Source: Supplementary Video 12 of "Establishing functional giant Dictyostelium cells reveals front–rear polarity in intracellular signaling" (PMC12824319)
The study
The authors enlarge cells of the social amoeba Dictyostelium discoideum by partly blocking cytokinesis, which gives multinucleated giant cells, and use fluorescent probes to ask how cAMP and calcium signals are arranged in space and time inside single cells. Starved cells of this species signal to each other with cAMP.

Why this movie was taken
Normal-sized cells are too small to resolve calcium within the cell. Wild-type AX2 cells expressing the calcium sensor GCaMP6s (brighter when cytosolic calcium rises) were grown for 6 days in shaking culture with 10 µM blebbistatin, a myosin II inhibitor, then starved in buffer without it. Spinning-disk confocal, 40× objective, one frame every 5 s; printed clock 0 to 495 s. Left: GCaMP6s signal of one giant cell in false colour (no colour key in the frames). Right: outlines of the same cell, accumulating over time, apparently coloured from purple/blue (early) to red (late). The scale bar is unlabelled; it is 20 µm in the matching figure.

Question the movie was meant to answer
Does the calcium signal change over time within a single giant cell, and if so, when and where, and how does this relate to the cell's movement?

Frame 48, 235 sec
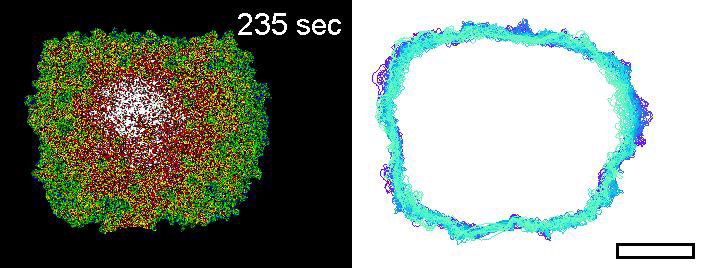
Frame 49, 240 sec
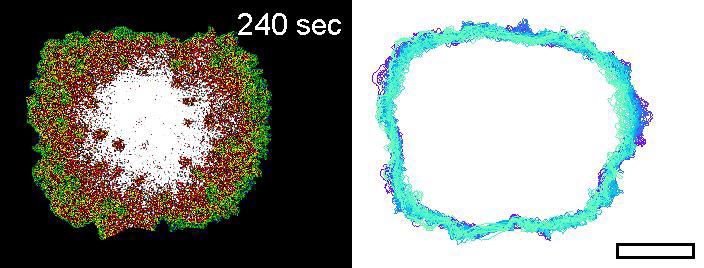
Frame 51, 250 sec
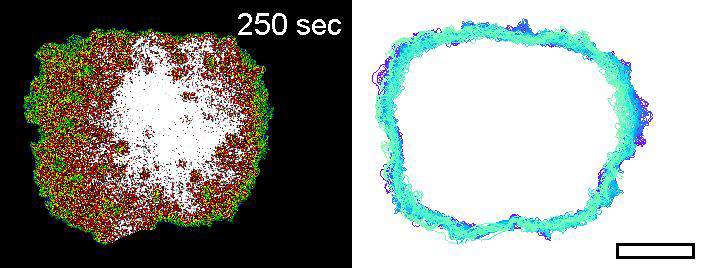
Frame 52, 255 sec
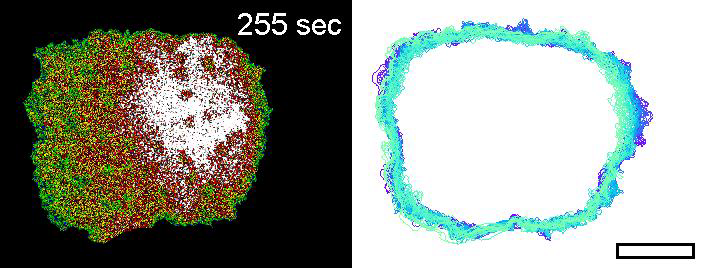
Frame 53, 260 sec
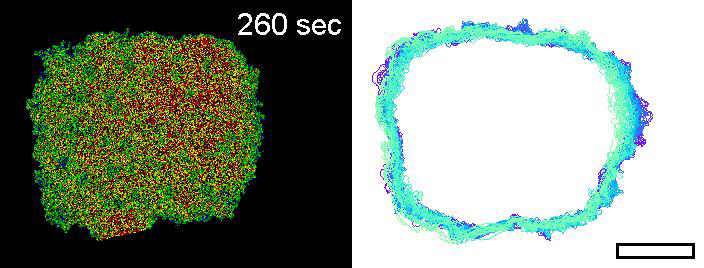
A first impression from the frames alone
A single cell carries an internal calcium wave that starts inside the cell, not at its rim. Seen: GCaMP6s brightens faintly in the interior at 230 s and forms an off-centre peak just under 20 µm wide at 235 s, with the margin barely raised. The strong zone then shifts toward the far half while the origin side falls first (250-255 s). A uniform whole-cell rise and fall would not shift like this. Known: external cAMP acts on surface receptors, so a rim-first pattern might be expected in a thin optical slice. Inference: regenerative store release, or entry through the upper or lower membrane near the imaged plane. The display saturates and the cell centre may be thicker, so wave speed is uncertain.

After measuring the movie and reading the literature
Calcium rise begins inside the giant cell
In one giant amoeba the first calcium pulse appears as an off-centre patch well inside the cell outline and then fades from one side to the other, as the authors already report; whether it starts deep inside or at the membrane above or below cannot be told from this movie.

The cause cannot be tested here: there are no z-sections, no calcium removal, no iplA mutant and no volume marker. What can be tested is where the signal first appears in the picture.

In the main cell's first pulse (one pulse, one cell) it appears inside the outline. At 230 s, before the display clips, an off-centre patch is 38% above its own baseline, the core 22%, and the band just inside the rim 5-7%. At 235 s the core is up 81% and the rim about 30%, so the rim is already responding. The core-minus-rim difference is 0.16 and then 0.50; the largest among 70 quiet frames is 0.065. The off-centre position is less secure at 230 s, where quiet frames give regression values that cover one of my two estimates, and clear at 235 s.

The later shift to the far half is mainly how the pulse ends: half-fall is 253.5 s on the left and 258.6 s on the right. The rise takes about one frame interval, edge depth predicts arrival as well as distance from the focus does, and the core is saturated from 240 s. A travelling rise is therefore not shown, and a larger core amplitude could imitate an earlier start.

Does it repeat? In Video 13, one cell of one, the interior leads the edge band in the first pulse, though the brightest pixel at 10 s is beside an edge notch. In Video 2 the interior exceeds the rim beyond the null in 6 of 12 onsets; one cell is even in all four, and none of the onsets is rim-first. The main cell's second pulse has a bright bulge near its margin from the start. So this is not a general rule.

Mechanism is open. The actin wave seen across the middle of the Video 13 cell hints that the slice is near the substrate, where entry at the ventral membrane would look like an interior patch (inference). In normal cells the cAMP response needs both external calcium and IplA, so store release and entry cannot be separated. Receptors on the top and bottom also weaken the 'rim-first' expectation.

The source paper reports this pulse: central rise at 235-245 s, upper-left first, decay from front to rear, plotted in Fig. 6, with a similar cell in Supp. Fig. 14. Its Supp. Fig. 13 puts the Fig. 7 cell's earliest rise at the front side instead. Supp. Fig. 2 has no spatial onset. What is left is a rim comparison, which the paper's grid omits.

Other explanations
1. Entry at the ventral or dorsal membrane, seen in projection. For: an actin wave is visible across the interior of the Video 13 cell, hinting at a slice near the substrate; cAMP-evoked calcium in normal cells needs external calcium. Against: nothing decisive in one plane. About 0.4.
2. IplA store release inside the cytoplasm. For: authors' view for the first phase; IplA required. Against: the same study finds no response without external calcium; untested in giant cells. About 0.35, and may combine with 1.
3. Same time course everywhere, larger amplitude in the core. For: the core clips, so a true core peak of delta F/F about 4 would equalise the fractional rise (arithmetic on); boxL shows no difference; Video 2 differences may be amplitude. Against: the early focus is upper-left but later signal is higher on the right. About 0.4 as at least part of the rise; it overlaps with 1 and 2.
4. Thickness, out-of-focus light or an unknown subtracted offset. For: resting core brighter than rim (105 v 83-90). Against: baseline division and the quiet-frame null. About 0.1.
5. Splice, drift or display change. Against: Fig. 6a shows the same sequence. Below 0.02.

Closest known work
Nearest: PMC12824319 (source, opened): the same pulse, with central onset, upper-left first rise and front-to-rear decay. Left as new: only a numerical rim-versus-interior comparison. PMC13696953 (opened, matching passages): GCaMP3 in normal Dictyostelium; cAMP transient peaks at about 12 s and needs external calcium and IplA; no origin within the cell found in the passages read. PMC9300675 (opened, matching passages): calcium waves between cells and in slugs, not within one cell. PMC555532 (abstract only, not opened): store liberation plus entry, transient lost in iplA-. Searches for waves inside giant or electrofused Dictyostelium returned only the source.

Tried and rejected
Colour-class half-rise times (core about 234 s, rim about 238 s): clipping biases the core early. Wave speed fit (about 2.5 um/s): unresolved at 5 s. First Video 13 rings: the mask included edge that later retracted, giving false rim peaks; redone. Nominal regression significance: replaced by the quiet-frame null. First Video 2 script ran out of memory. First Video 2 onset script: onset triggered by moving edges and I called two cells unmeasurable; rerun with a null and clipping check, which made boxL usable and even. midR dropped because box lines cross it.

